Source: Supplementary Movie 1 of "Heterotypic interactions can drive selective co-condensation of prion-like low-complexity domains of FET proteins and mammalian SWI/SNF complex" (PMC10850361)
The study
The authors use purified proteins and cultured cells to examine whether and how prion-like low-complexity domains (PLDs) of FUS and of SWI/SNF subunits, including SS18, interact.

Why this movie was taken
It is a light-activation test in living HEK293T cells co-expressing two proteins, described as below their saturation concentrations. OptoFUS-PLD-NLS (red) is Cry2-mCherry-FUS PLD with a nuclear localization signal; Cry2 is a domain that homo-oligomerizes in blue light. GFP-SS18 PLD (green) has no Cry2. Cells were exposed to blue light (488 nm) during confocal imaging, at 37 °C. Panels, judged from the colours: left GFP, middle mCherry, right merge. The middle panel is blank in the last frame of the file. The clock runs from 00:00 to 00:36, probably min:s, over 19 frames (about 2 s apart). Scale bar 10 µm. The exact moment the blue light starts is not marked.

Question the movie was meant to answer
When blue light activates OptoFUS-PLD, how do the distributions of the red and green proteins in the nucleus change over time, if at all, and how do they compare?

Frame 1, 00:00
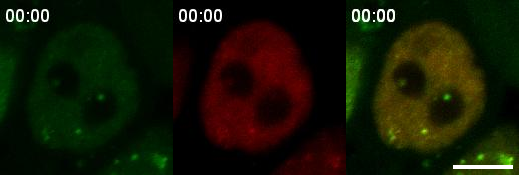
The nucleus of this HEK293T cell holds two tyrosine-rich prion-like domains, both mostly dissolved in the nucleoplasm. In the full-length proteins, such disordered domains make weak, multivalent contacts: FUS uses its own to self-associate and condense, and SS18, a subunit of the SWI/SNF (BAF) chromatin remodeller, forms nuclear condensates through its own tyrosines (PMC8253816). Below saturation, these contacts form and break without building a dense phase. Cry2 changes that on demand, because blue light makes it oligomerize, raising the valence of OptoFUS-PLD and lowering the concentration needed to condense. GFP-SS18 PLD has no light sensor, so any light-driven redistribution of it would have to follow from contact with FUS PLD, direct or indirect.

At the start, OptoFUS-PLD spreads almost evenly through the nucleoplasm and is depleted from two large round nucleoli, as expected of an unclustered protein kept out of those dense, RNA-rich bodies. GFP-SS18 PLD shares that pattern, but already forms a few foci, near the lower nuclear edge and within the nucleolar areas; a neighbouring cell has more. So SS18 PLD is not wholly dispersed. OptoFUS-PLD is already about 1.4 times its surroundings at the clearest lower focus, and similarly enriched at the neighbour's foci, but not at the bright focus in the lower nucleolus. Some SS18 clusters therefore already hold a little FUS PLD, although exciting GFP may itself have begun to activate Cry2.

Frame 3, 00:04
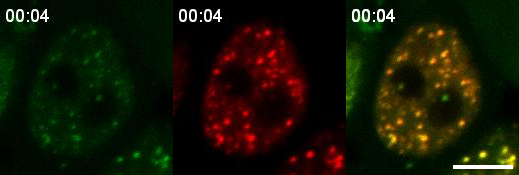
Blue light has evidently activated Cry2, and OptoFUS-PLD condenses almost at once: by 00:02 the even nucleoplasmic pool has broken into dozens of foci. By 00:04 many are brighter and more distinct while the nucleoplasm between them has dimmed by about a quarter with no loss from the nucleus as a whole, so they grow by drawing in dissolved protein, perhaps with some merging. Such speed fits short diffusion distances and many nucleation sites; the nucleoli remain largely excluded.

GFP-SS18 PLD, which cannot sense light, gathers at many of the same sites with no lag resolvable at 2 s, and its own dissolved pool between foci dims by about 15%. This suggests that clustered FUS PLD offers a dense, multivalent surface that recruits SS18 PLD, directly or through a shared partner. Recruitment also runs the other way: SS18 foci already present near the lower nuclear edge and in the neighbouring cell rapidly gain OptoFUS-PLD, so they probably act as seeds. The weak SS18 focus in the upper nucleolus also gains some OptoFUS-PLD. The brighter one in the lower nucleolus gains almost none, which argues against simple GFP bleed-through and suggests that foci differ in access or make-up.

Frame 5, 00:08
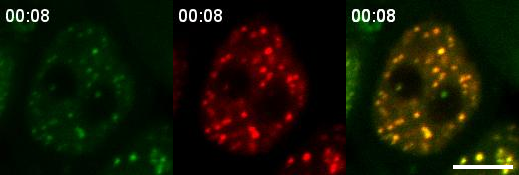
The condensates have passed from rapid nucleation to coarsening: small, crowded OptoFUS-PLD foci give way to fewer, better-separated ones, most clearly between the nucleoli. Foci that meet probably coalesce, and growing ones may also take up dissolved protein, though some may simply drift out of the focal plane. Near the lower nuclear edge, two neighbouring foci close from about 2 µm apart at 00:04 to 1.5 µm at 00:06 and form one elongated body by 00:08, its two centres about 1 µm apart. It has not rounded up, so they may be fusing slowly or only touching; chromatin could also constrain their shape.

GFP-SS18 PLD follows the same rearrangement, including that joined body and the newly distinct foci between the nucleoli. It therefore moves with the FUS PLD assemblies, as expected of a partner held within or on them, though this resolution cannot separate mixing from surface attachment. The SS18 focus in the lower nucleolus still gains almost no OptoFUS-PLD, whereas the weaker one in the upper nucleolus keeps the little it gained. Lying within a nucleolus therefore does not by itself decide whether FUS PLD joins.

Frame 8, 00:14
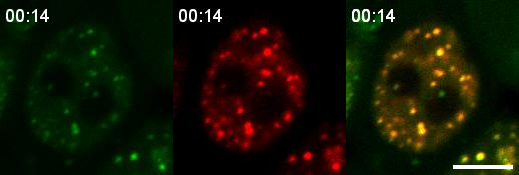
The condensates have moved from the initial burst of assembly to slower encounters and rearrangement. Between the nucleoli, two OptoFUS-PLD foci come into contact by 00:10, are still distinguishable as two at 00:12, and form one short, elongated body by 00:14. This looks like gradual coalescence, though touching without mixing would look similar. The joined body near the lower nuclear edge turns over the same interval but remains elongated and two-lobed. Small, fluid droplets would often round up within seconds, so these assemblies are probably viscous, partly crosslinked by Cry2, or held by chromatin.

GFP-SS18 PLD follows both rearrangements, keeping the lobed outline at the lower site, so the two domains still move as one assembly. The upper nucleolar SS18 focus keeps the weak OptoFUS-PLD signal it acquired in the first seconds, while the lower and brighter SS18 focus still has almost none; FUS PLD uptake therefore differs between two foci that both appear nucleolar. Fading foci at the lower side may have left the focal plane rather than dissolved.

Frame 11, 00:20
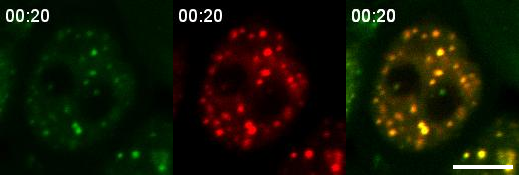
The condensates have entered a slow phase: most foci jiggle around fixed positions, and no new merger is clear. The two-lobed assembly near the lower nuclear edge tilts back and forth, yet its lobes remain distinct in both proteins about 12 s after they joined. The elongated body between the nucleoli has not rounded up either, and its smaller neighbour stays close without fusing. Such persistence favours slow internal rearrangement or adhesion over rapid liquid fusion, perhaps through continued Cry2 crosslinking. Surrounding chromatin probably limits encounters between foci; simulations of nucleoli show a chromatin network hindering coalescence and coarsening (PMC8613291).

Slow does not mean finished: GFP-SS18 PLD in the two-lobed assembly grows by about 40% from 00:14 to 00:20, and the body between the nucleoli brightens too. SS18 PLD therefore probably keeps accumulating at the larger assemblies after the burst, although better focus could add to this. The SS18 focus in the lower nucleolus still gains almost no FUS PLD, making a mere delay in recruitment less likely. Foci along the nuclear edge sharpen or fade unevenly, which could be focal drift as much as growth or dissolution.

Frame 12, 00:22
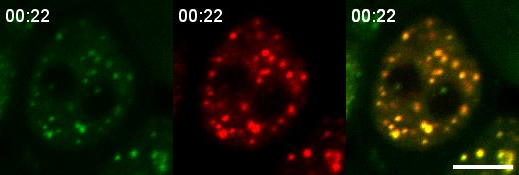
The condensate population probably did not rebuild itself in these 2 s; the cell or focal plane more likely shifted, bringing a different set of assemblies into view. Many foci appear, fade or change place at once, especially along the nuclear edge, while the nuclear outline narrows at the top, so the brighter cluster at the lower edge cannot be read as new growth or fusion.

The change is still informative: the newly sharp OptoFUS-PLD foci in the upper nucleus, along the nuclear edge and in the lower cluster nearly all contain GFP-SS18 PLD. Co-assembly is therefore a property of condensates through much of the nucleoplasm, although their apparent SS18 PLD content varies. The SS18 focus in the lower nucleolus still lacks appreciable FUS PLD.

The two-lobed assembly has a shallower notch in OptoFUS-PLD but stays elongated, which could mean slow coalescence or simply a different tilt. The body between the nucleoli and its smaller neighbour remain separate.

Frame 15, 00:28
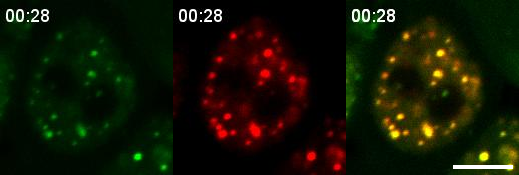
The condensate population has partly returned to the view it had before 00:22, so several apparent gains at 00:28 are probably old assemblies coming back into focus rather than new mergers. Just above the body between the nucleoli, the bright focus that stood out at 00:20 faded among small neighbours at 00:22 and 00:24; by 00:28 it is again bright in both OptoFUS-PLD and GFP-SS18 PLD, at the same place, and those neighbours have faded.

The body between the nucleoli, still oblong at 00:26, looks nearly round in both proteins. It also carries about 40% more OptoFUS-PLD and nearly twice the GFP-SS18 PLD it showed at 00:24. A droplet that merely relaxes keeps its contents, so relaxation alone cannot explain this: the body may have taken in a small focus, turned so that its lobes overlap along the viewing axis, or come into sharper focus. Liquid rounding is therefore possible but not shown.

The assembly near the lower nuclear edge changes outline but stays elongated, and the central body's small neighbour remains separate, as viscous, crosslinked or chromatin-held material would behave. The OptoFUS-PLD focus beside the lower nucleolus broadens as it dims, which suggests defocus rather than dissolution. The SS18 focus inside that nucleolus still lacks appreciable FUS PLD.

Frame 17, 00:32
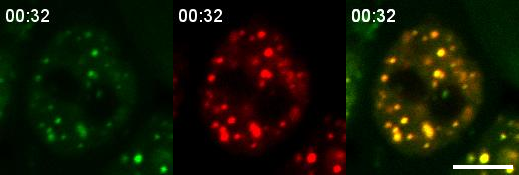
The condensates are still meeting, but contact does not quickly make them one round droplet. At the lower side of the nucleus, away from the two-lobed assembly, a small OptoFUS-PLD focus and its larger neighbour, side by side since 00:22, move from about 1.8 µm apart at 00:30 to 0.9 µm at 00:32 and join into one elongated, necked body. GFP-SS18 PLD marks both parts and still shows them as two peaks, so two mixed assemblies are meeting; they may be starting to coalesce or only touching.

The body between the nucleoli, nearly round at 00:28, is oblong again at 00:30 and has a side shoulder by 00:32 in both proteins, while its total content hardly changes. It was therefore probably a lobed body seen in another orientation rather than a relaxed droplet, although a further small focus could also have joined it. The older two-lobed assembly also stays elongated, favouring very viscous or partly crosslinked material.

The SS18 focus in the lower nucleolus still lacks appreciable FUS PLD.

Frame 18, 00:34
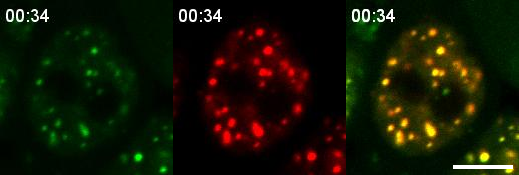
Contacts between condensates are having different outcomes. The assembly between the nucleoli, which had only a shoulder at 00:32, now resolves into a larger and a smaller lobe side by side, and GFP-SS18 PLD shows them as two nearly separate spots. Its parts are therefore touching or stuck together rather than fully mixed, whether they are the original pair seen at a new angle or include a newly arrived focus. By contrast, the body that was necked at 00:32, at the lower side of the nucleus, is now a smoother oblong. Its OptoFUS-PLD signal is at the display ceiling, which can hide a neck, but GFP-SS18 PLD, below that ceiling, has also gone from two peaks to one peak with a shoulder. That would fit slow coalescence, yet the brighter end has switched, so a tilt or focal change is an equally good reading.

Hazy OptoFUS-PLD along the nuclear edge beside the lower nucleolus sharpens into distinct foci that also contain GFP-SS18 PLD. Several sharpen together, so a focal shift is likelier than fresh nucleation. The SS18 focus in that nucleolus still lacks appreciable FUS PLD.

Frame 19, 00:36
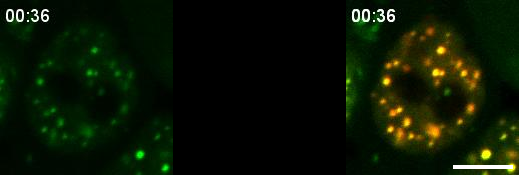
The condensates persist to the end of the record, and OptoFUS-PLD has not dissolved: its own panel is blank, but its signal remains in the merged view, where most foci still contain GFP-SS18 PLD. The two lobes between the nucleoli stay side by side without mixing into one round body. The older assembly near the lower nuclear edge blurs in both proteins and roughly halves in GFP-SS18 PLD, while small foci along the opposite nuclear edge sharpen. OptoFUS-PLD there is near the display ceiling and cannot show a matching loss, so a focal shift explains this better than selective loss of SS18 PLD. The smoothed oblong body also blurs, so its coalescence remains unproven.

Over 36 s, OptoFUS-PLD clustered within seconds, SS18 PLD joined it without its own light sensor and kept building up at the larger assemblies, and slow, incomplete merging followed. FUS PLD clusters therefore probably recruit SS18 PLD, directly or through a partner, although this movie has no Cry2-only control. The SS18 focus in the lower nucleolus still lacks appreciable FUS PLD, so co-assembly is widespread but not universal.

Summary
FUS and SS18 PLDs are disordered domains that can make weak, multivalent contacts. Below saturation, OptoFUS-PLD stays dissolved until blue light makes Cry2 oligomerize, raising its valence. At 00:00 it is almost even in the nucleoplasm and depleted from nucleoli; GFP-SS18 PLD is mostly diffuse but already has a few foci, some slightly enriched in OptoFUS-PLD. By 00:02 OptoFUS-PLD breaks into dozens of foci; the pool between them dims by about a quarter by 00:04 and a third by 00:14 with little change in the nuclear total, so dissolved protein is feeding them. GFP-SS18 PLD, without a light sensor, gathers at many of the same sites with no lag resolvable at 2 s, and keeps building up at larger assemblies. From about 00:06 to 00:14, neighbouring foci meet and become fewer. Later encounters are slow: joined bodies stay elongated or lobed, suggesting viscous, crosslinked or chromatin-held material, and no liquid rounding is proven. Apparent changes around 00:22, 00:28 and 00:34–00:36 include focal shifts. Mixed condensates persist to 00:36.

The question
OptoFUS-PLD changes from nearly even to punctate within about 2 s, and GFP-SS18 PLD redistributes to most of the same nucleoplasmic foci in parallel. The 00:00 and 00:08 frames show the change; 00:22, 00:32 and the merged view at 00:36 show that co-localization lasts. The match is not complete: SS18 foci exist before activation, relative SS18 PLD content seems to vary, and the SS18 focus in the lower nucleolus gains almost no FUS PLD. The movie answers clearly how the distributions change and compare, but only partly why. In other HEK293T cells, mCherry-Cry2 alone stayed diffuse in blue light (PMC13604679). Without that control here, GFP alone or SS18 PLD illuminated without OptoFUS, the movie cannot prove that FUS PLD itself recruits SS18 PLD, or does so directly.

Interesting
1. Two SS18 PLD foci that appear nucleolar behave differently: the weaker, in the upper nucleolus, gains OptoFUS-PLD by 00:04 and keeps it until the focus fades from view after 00:20, while the brighter, in the lower nucleolus, stays nearly free of it. They may differ in composition, or in how deep inside the nucleolus they lie. The observation is fairly secure, the cause is not. Test with nucleolar markers, z-stacks and a nucleolus-targeted OptoFUS-PLD.

2. SS18 foci present at 00:00, in this nucleus and a neighbouring cell, rapidly gain OptoFUS-PLD. They may seed condensation, making recruitment reciprocal. The same study's Movies 2 and 3 support this: OptoFUS-PLD rises at pre-existing SS18 foci within 2 s, although most foci in Movie 2 form elsewhere, so seeds help but are not required. Test by varying SS18 PLD expression and measuring the light dose and time needed for FUS clusters, with tyrosine-mutant SS18 PLD as control.

3. Joined condensates keep their lobes for many seconds, both proteins sharing the outline. This could mean high viscosity, Cry2 crosslinking or chromatin confinement. Slow fusion is likely, but focus and tilt limit confidence. Test with fast volumetric imaging, FRAP of each protein, weaker illumination and altered chromatin compaction.

